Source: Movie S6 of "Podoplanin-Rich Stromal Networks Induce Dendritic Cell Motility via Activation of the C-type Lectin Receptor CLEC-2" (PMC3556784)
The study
The authors ask whether CLEC-2, a receptor on mouse dendritic cells (DCs), has a role in how DCs behave and move. Its ligand, podoplanin (PDPN), is carried by stromal cells, including the fibroblastic reticular cells (FRCs) of lymph nodes. They use knockout mice, tissue imaging and a 3D co-culture of DCs with FRCs.

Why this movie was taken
It is the CLEC-2-deficient condition of the 3D co-culture, to be compared with wild-type DCs on wild-type FRCs (a separate movie). Clec1b−/− DCs (label in frame: "CLEC-2 KO DCs") were seeded with wild-type lymph node FRCs in a collagen/Matrigel gel; the stated DC:FRC ratio for the system is 5:1. Single panel, transmitted light, grey scale, no fluorescent marker; individual cells are not labelled in the frames. Frames are 2 min apart; 33 frames, so about 64 min if none are missing. No clock is printed. Scale bar 50 µm.

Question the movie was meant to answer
What shape do DCs lacking CLEC-2 have, and how do they behave over time with respect to the FRCs?

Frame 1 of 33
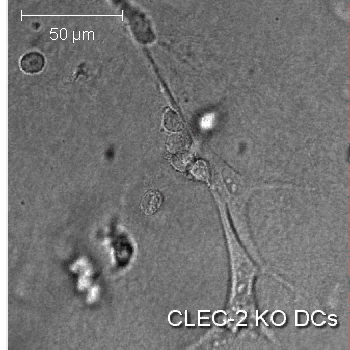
This gel rebuilds a piece of lymph node stroma: FRCs stretch through collagen/Matrigel as a contractile scaffold, and DCs meet them in three dimensions. In lymph nodes, FRCs form the network along which arriving DCs crawl, and they display PDPN. CLEC-2 on a DC can bind that PDPN; in platelets, CLEC-2 signals through Syk, and in DCs contact with PDPN is reported to be enough to induce protrusions (PMC3439854, PMC8325952). Here the FRCs still offer PDPN but the DCs lack the receptor, so the test is whether they can still attach, spread and crawl along stroma.

At the start, the likely FRCs are well spread: a broad, vesicle-containing body tapers into a long process that meets a thin extension from a second elongated cell. A flatter FRC, with two nucleoli visible in its nucleus, lies along this taper and holds thin lateral processes out into the gel. Four compact cells, about 10–13 µm across and probably the knockout DCs, are clustered against this strand, so contact with FRCs evidently does not require CLEC-2. They are rounded, with only short surface ruffles or spikes and, on the lowest, a small taper toward the FRC; none has long dendrites. Two similar-sized round cells lie free in the gel, their identity and viability uncertain. One frame cannot show whether the clustered cells are adherent, moving or merely settled there.

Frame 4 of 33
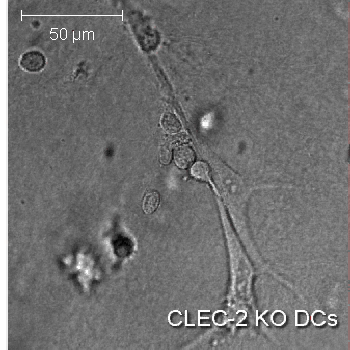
The putative knockout DCs are active but not travelling: over about 6 min the clustered cells reshape and jostle while staying against the FRC strand. One middle cell becomes a smooth sphere, its neighbour is squeezed into a pale, elongated profile on the outer side, and the lowest stays round, joined to the FRC by a narrow stalk that could be its own tail or the FRC's tip. Actomyosin cortex remodelling without a sustained leading edge would explain this, though the cause cannot be assigned to CLEC-2 loss without wild-type cells.

Two out-of-focus objects away from the strand, not discussed before, look like living cells: their outlines change every 2 min, with stubby projections appearing and withdrawing, yet they barely relocate. If they are DCs, protrusion itself survives without CLEC-2, but defocus blurs its true form.

The upper elongated cell's body slides about 4–5 µm toward the cluster as its leading process thickens, so the scaffold is also moving.

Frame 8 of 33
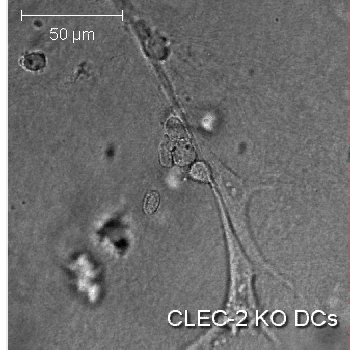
The putative knockout DCs keep remodelling their cortex but still gain no ground: over these 8 min the clustered cells shift by only 2–3 µm and pack together. The upper one closes on the middle one, which turns from a smooth sphere into a broader cell with dark, vacuole-like spots, while the lowest keeps its short taper onto the FRC process. Sustained contact with little crawling suggests adhesion, or simple confinement, without a stable front.

The two defocused cells elongate and become lobed. The darker one does more than probe: its leading end reaches out within 2–4 min and most of its mass follows, carrying its centre about 6 µm while the rear end stays where it was. That is the first half of a migration step, so if it is a DC, displacement off the strand does not need CLEC-2. The other reaches out one end while its body stays put. One free round cell, smooth until now, develops surface bumps in the last few minutes. Ruffling or blebbing could do this, so it is probably alive; the oval one is inert.

The upper body advances another ~5 µm, about 0.6 µm/min. It now bulges beside a continuous strand, so my reading of it as an FRC body is uncertain: it could be a separate cell crawling along the FRC.

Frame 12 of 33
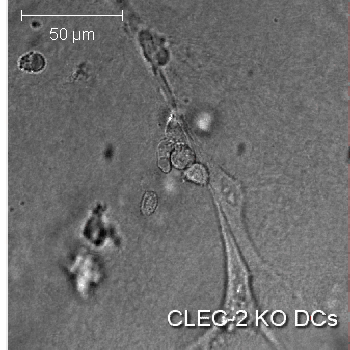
The stroma and the DC contacts on it are being remodelled together, still without net crawling by the clustered cells. The lowest putative knockout DC loses its taper toward the FRC late in the interval. It becomes broad and polygonal, leaving only a thin, faint strand, so the stalk was probably partly its own tail, now retracted, or an FRC tip pulling away. The middle cell loses its dark spots and rounds up, while the upper one draws into a point along the strand. Beside them, the flatter FRC gives up its upper lateral process, leaving only a faint line in the gel, and pulls in its curved side edge; its nucleus slides about 4 µm along the strand away from the cluster. Detachment followed by actomyosin recoil fits, though focus could contribute.

The darker defocused cell completes its step: the rear is drawn in and the body moves on roughly 7 µm (about 0.9 µm/min), sending out short branched arms. If it is a DC, CLEC-2 is not essential for protrusion or slow displacement, at least off the strand.

The free round cell becomes knobbly within 2 min, then splits by a deep cleft into a smooth lobe and a coarser, granular one, and stays that way. Persistent blebbing or early apoptosis fits; division is possible. The upper body slows, advancing only 2–3 µm.

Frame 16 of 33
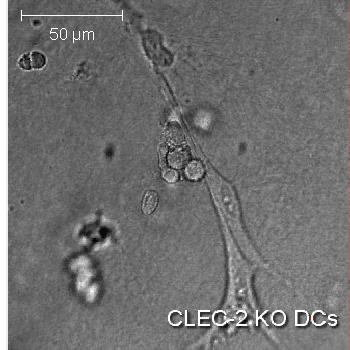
The putative knockout DCs still change shape against the stroma without crawling along it. The lowest cell rounds from a polygon into a sphere beside the FRC, so its spreading was brief. The squeezed outer cell swells at its lower end into a bulb about 4 µm further on, leaving a narrow neck beside the middle cell. Cortical contraction or neighbour pressure driving cytoplasm into that end would explain this better than a crawling front.

The flatter FRC continues pulling in its side edge by about 4 µm, mostly early, and becomes a slim spindle along the strand. Sharper focus may exaggerate this, but its nucleus also slides another 4 µm away from the cluster, so the cell really is shifting; actomyosin tension fits. The clustered cells do not follow it.

The darker defocused cell rearranges its arms but moves only 2–3 µm net, so its earlier displacement was not sustained. Its neighbour loses side projections and lengthens into lobes.

The free round cell keeps its deep cleft, with one smooth lobe and one knobbly one. Persistent blebbing or apoptosis fits the unequal lobes better than division, which remains possible.

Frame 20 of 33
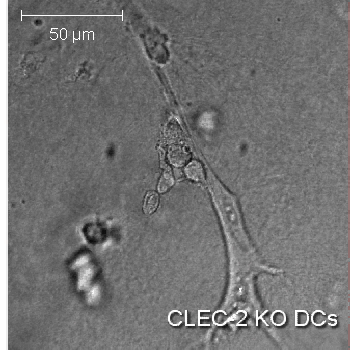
One putative knockout DC now makes the cluster's clearest directed extension, away from the FRC strand. The squeezed outer cell's bulb becomes a tapered lobe that reaches about 7 µm, mostly in the last 4–6 min, and touches the inert oval body while its narrow neck stays among its neighbours. My pressure-driven explanation may still hold, but the taper and steady direction also fit active protrusion. The lowest cell turns from sphere to polygon again, with ruffles on its FRC side and a thin strand to the lobed cell. These cells can therefore spread, if briefly, without CLEC-2, but none crawls along the stroma.

The free cleft cell loses its refractile outline between one frame and the next, within 2 min, leaving a faint granular ghost. Membrane rupture, probably late in apoptosis, fits best, so division now looks very unlikely.

The darker defocused cell extends an arm, partly withdraws it and rounds its body, with little net movement. The flatter FRC's nucleus slides about 5 µm farther from the cluster, again without carrying it. Where the two lower FRCs overlap, a stubby side process replaces the long thin one, and the upper body recoils 2–3 µm late on, so the scaffold keeps remodelling too.

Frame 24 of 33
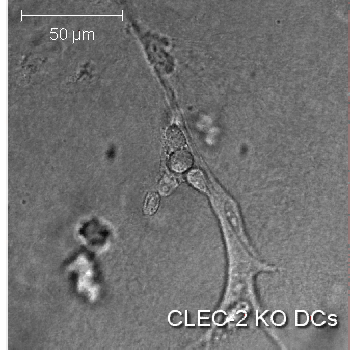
The outer knockout DC's directed extension stalls and becomes sideways spreading: within 2–4 min its tapered lobe broadens into a polygon and its side toward the lowest cell draws out as a thicker bridge. The tip stays against the inert oval body, and fine spikes appear briefly on the outer edge. So protrusive activity survives without CLEC-2, but polarity is not held.

The lowest cell tapers again along the FRC edge and ends about 4 µm farther along. The FRC's nuclear region and the other clustered cells shift 2–4 µm the same way, so stromal movement could have carried it; this is not clear crawling. The middle cell rounds into a sphere.

The darker defocused cell throws out a bent arm of over 10 µm within 2 min, loses it by the next frame, then briefly makes a shorter one, while its body stays put. Fast actin-driven extension without stable adhesion would fit, though defocus may hide parts of the arm. A third defocused object, beside the strand and compact until now, gains lobes reaching roughly 7 µm on one side; it is probably a cell extending, or a second one arriving beside it. The upper body regains its lost ground, advancing 4–5 µm.

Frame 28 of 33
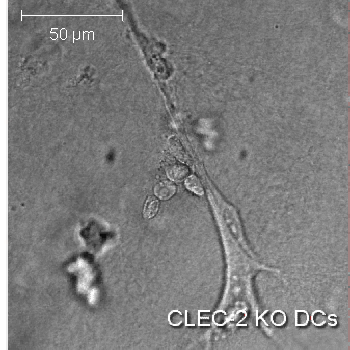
The putative knockout DCs now mostly withdraw what they had extended. The outer cell loses its bridge toward the lowest cell by about 4 min, briefly shows angular corners, then rounds up against the inert oval body. The lowest cell pulls in its taper last, ending as a compact oval beside the FRC. Cortical contraction outlasting weak adhesions would explain this, without showing that CLEC-2 loss is the cause.

The middle cell broadens and shifts about 6 µm, but inert specks move about 2 µm the same way. Gel or stage drift therefore explains part of this shift. The upper clustered cell fades into a granular outline with frilly material beside it; thin spreading, defocus or death are all possible.

The FRC's lower process retracts late to a blunt tip, leaving a faint strand, so the scaffold is releasing attachments too. The darker defocused cell holds a stubby arm over the last frames without moving its body. The upper body keeps its two unequal lobes, and the defocused object beside the strand keeps its extra lobes.

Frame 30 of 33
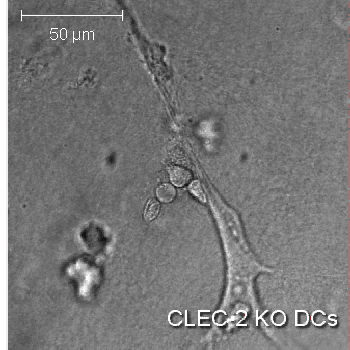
The putative knockout DCs repeat the same cycle of brief extension and recoil instead of starting to migrate. The lowest cell leaves its oval state within 2 min, stretching along the FRC edge, then shortens to a wedge that still points along the strand. Its tip gains only about 2 µm beyond the drift shared by inert specks, so renewed spreading is clear but crawling is not. The outer cell becomes a smooth sphere about 10 µm across without enlarging, as cortical tension without spreading, or a failing cell, would produce; the middle cell draws out one corner.

The darker defocused cell branches its arm within 2 min, then loses most of it by the next frame without shifting its body; its neighbour pulls in an end lobe and broadens. Protrusion therefore continues, probably without lasting traction.

The upper clustered cell stays granular and ill-defined, which fits death somewhat better, though thin spreading remains possible. The FRC's side process shortens slightly. The upper body keeps its two lobes on either side of a notch and does not advance, so its movement along the strand has paused.

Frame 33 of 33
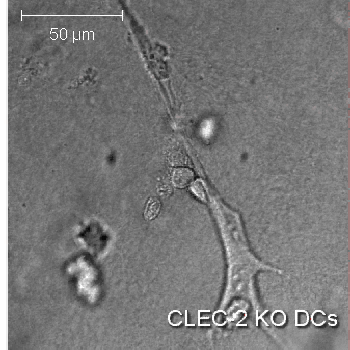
The outer putative knockout DC probably dies: within 2 min its smooth sphere collapses into a faint, granular remnant, which then shrinks to a small vesicle-filled body with fragments beside it. Such abrupt loss of a whole outline fits membrane rupture better than retraction or defocus, since its neighbours stay sharp. Its rounding just before, which came without measurable swelling, may therefore have been part of dying, and says little about CLEC-2.

The surviving clustered cells stay put: the lowest remains a short wedge on the FRC, and the middle one rounds, flattened against the granular upper cell. The darker defocused cell throws a forked arm of about 10 µm within 2 min, loses it by the next frame, then keeps short corners without travelling. The defocused object beside the strand draws its extra lobes in and is compact again. The FRC's side process regrows about 3 µm.

Over about 64 min, putative knockout DCs contact FRCs and protrude briefly, but none in the cluster sustains dendrites or crawls along stroma. One movie of few unlabelled cells, some of them dying, cannot by itself assign this to CLEC-2 loss.

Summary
FRCs act as a contractile, PDPN-bearing scaffold, while the DCs against them lack CLEC-2. At 0 min, four compact, putative knockout DCs already touch the FRC strand. They round, wedge and repack against it throughout. The outer one makes the cluster's clearest extension at about 34–38 min, spreads sideways by 46 min, rounds by 54 min and probably lyses after 58 min. The lowest repeatedly tapers and rounds. Surviving clustered cells hold their place for about 38 min, then end roughly 10 µm along the strand; gel or stage drift explains about 3 µm of this. Three defocused cells off the strand also reshape; the darkest travels about 14 µm between 6 and 28 min (about 0.6 µm/min), then stays put and throws out arms. Meanwhile the flatter FRC drops a lateral process, narrows into a spindle, mostly by 38 min, and its nucleus slides along the strand. A free round cell blebs, splits by a cleft and becomes a ghost by 36 min.

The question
Largely. Putative CLEC-2-deficient DCs are mostly rounded or briefly polygonal, with short, unstable protrusions and no lasting dendrites. They keep contact with FRCs, but those in the cluster neither spread stably nor clearly crawl along them (frames 1, 8, 20, 28, 33). In the companion wild-type movie, most DCs on the FRC strand are elongated along it, some with thin branched dendrites, and one travels about 55 µm in four frame intervals; a few also round up and pause, so rounding alone is not specific to the knockout. The contrast fits reports that FRC contact induces DC protrusions through CLEC-2 (PMC8325952) and that PDPN–CLEC-2 binding promotes DC motility (PMC3439854). Protrusion and slow displacement persist without CLEC-2: the outer cell extends by frame 20, and the darkest defocused cell moves and extends arms. Limits are one field per genotype, few unlabelled cells, probable deaths, drift and defocus. The upper body advances about 17 µm along the strand, drift included; if it is a DC, it would be an exception, but still slow.

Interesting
1. The darkest defocused cell first translocates, then from about 28 min makes arms of about 10 µm within 2 min and loses them by the next frame without moving its body. Actin protrusion may become uncoupled from traction. Moderate confidence; identity and focus are uncertain. Test with labelled DCs, LifeAct, z-stacks and bead-based traction measurements.

2. The flatter FRC's nucleus shifts about 20 µm along the strand after drift is removed, most of it between 14 and 38 min, yet the cluster does not follow until after 38 min. The FRC can therefore slide past knockout DCs rather than carry them, so their attachment may be loose, or to other FRC processes. Moderate confidence. Test with nuclear labels, gel beads and myosin inhibition. Later work reports that CLEC-2 inhibits PDPN-dependent FRC contractility (PMC8325952), so adding recombinant CLEC-2 would be informative.

3. A free cell and the outer clustered cell probably rupture, each within one 2-min interval, after blebbing or rounding. Poor viability could mimic weak spreading. Fairly confident of death, not its cause. Test with annexin V and a membrane-impermeant dye in both genotypes.

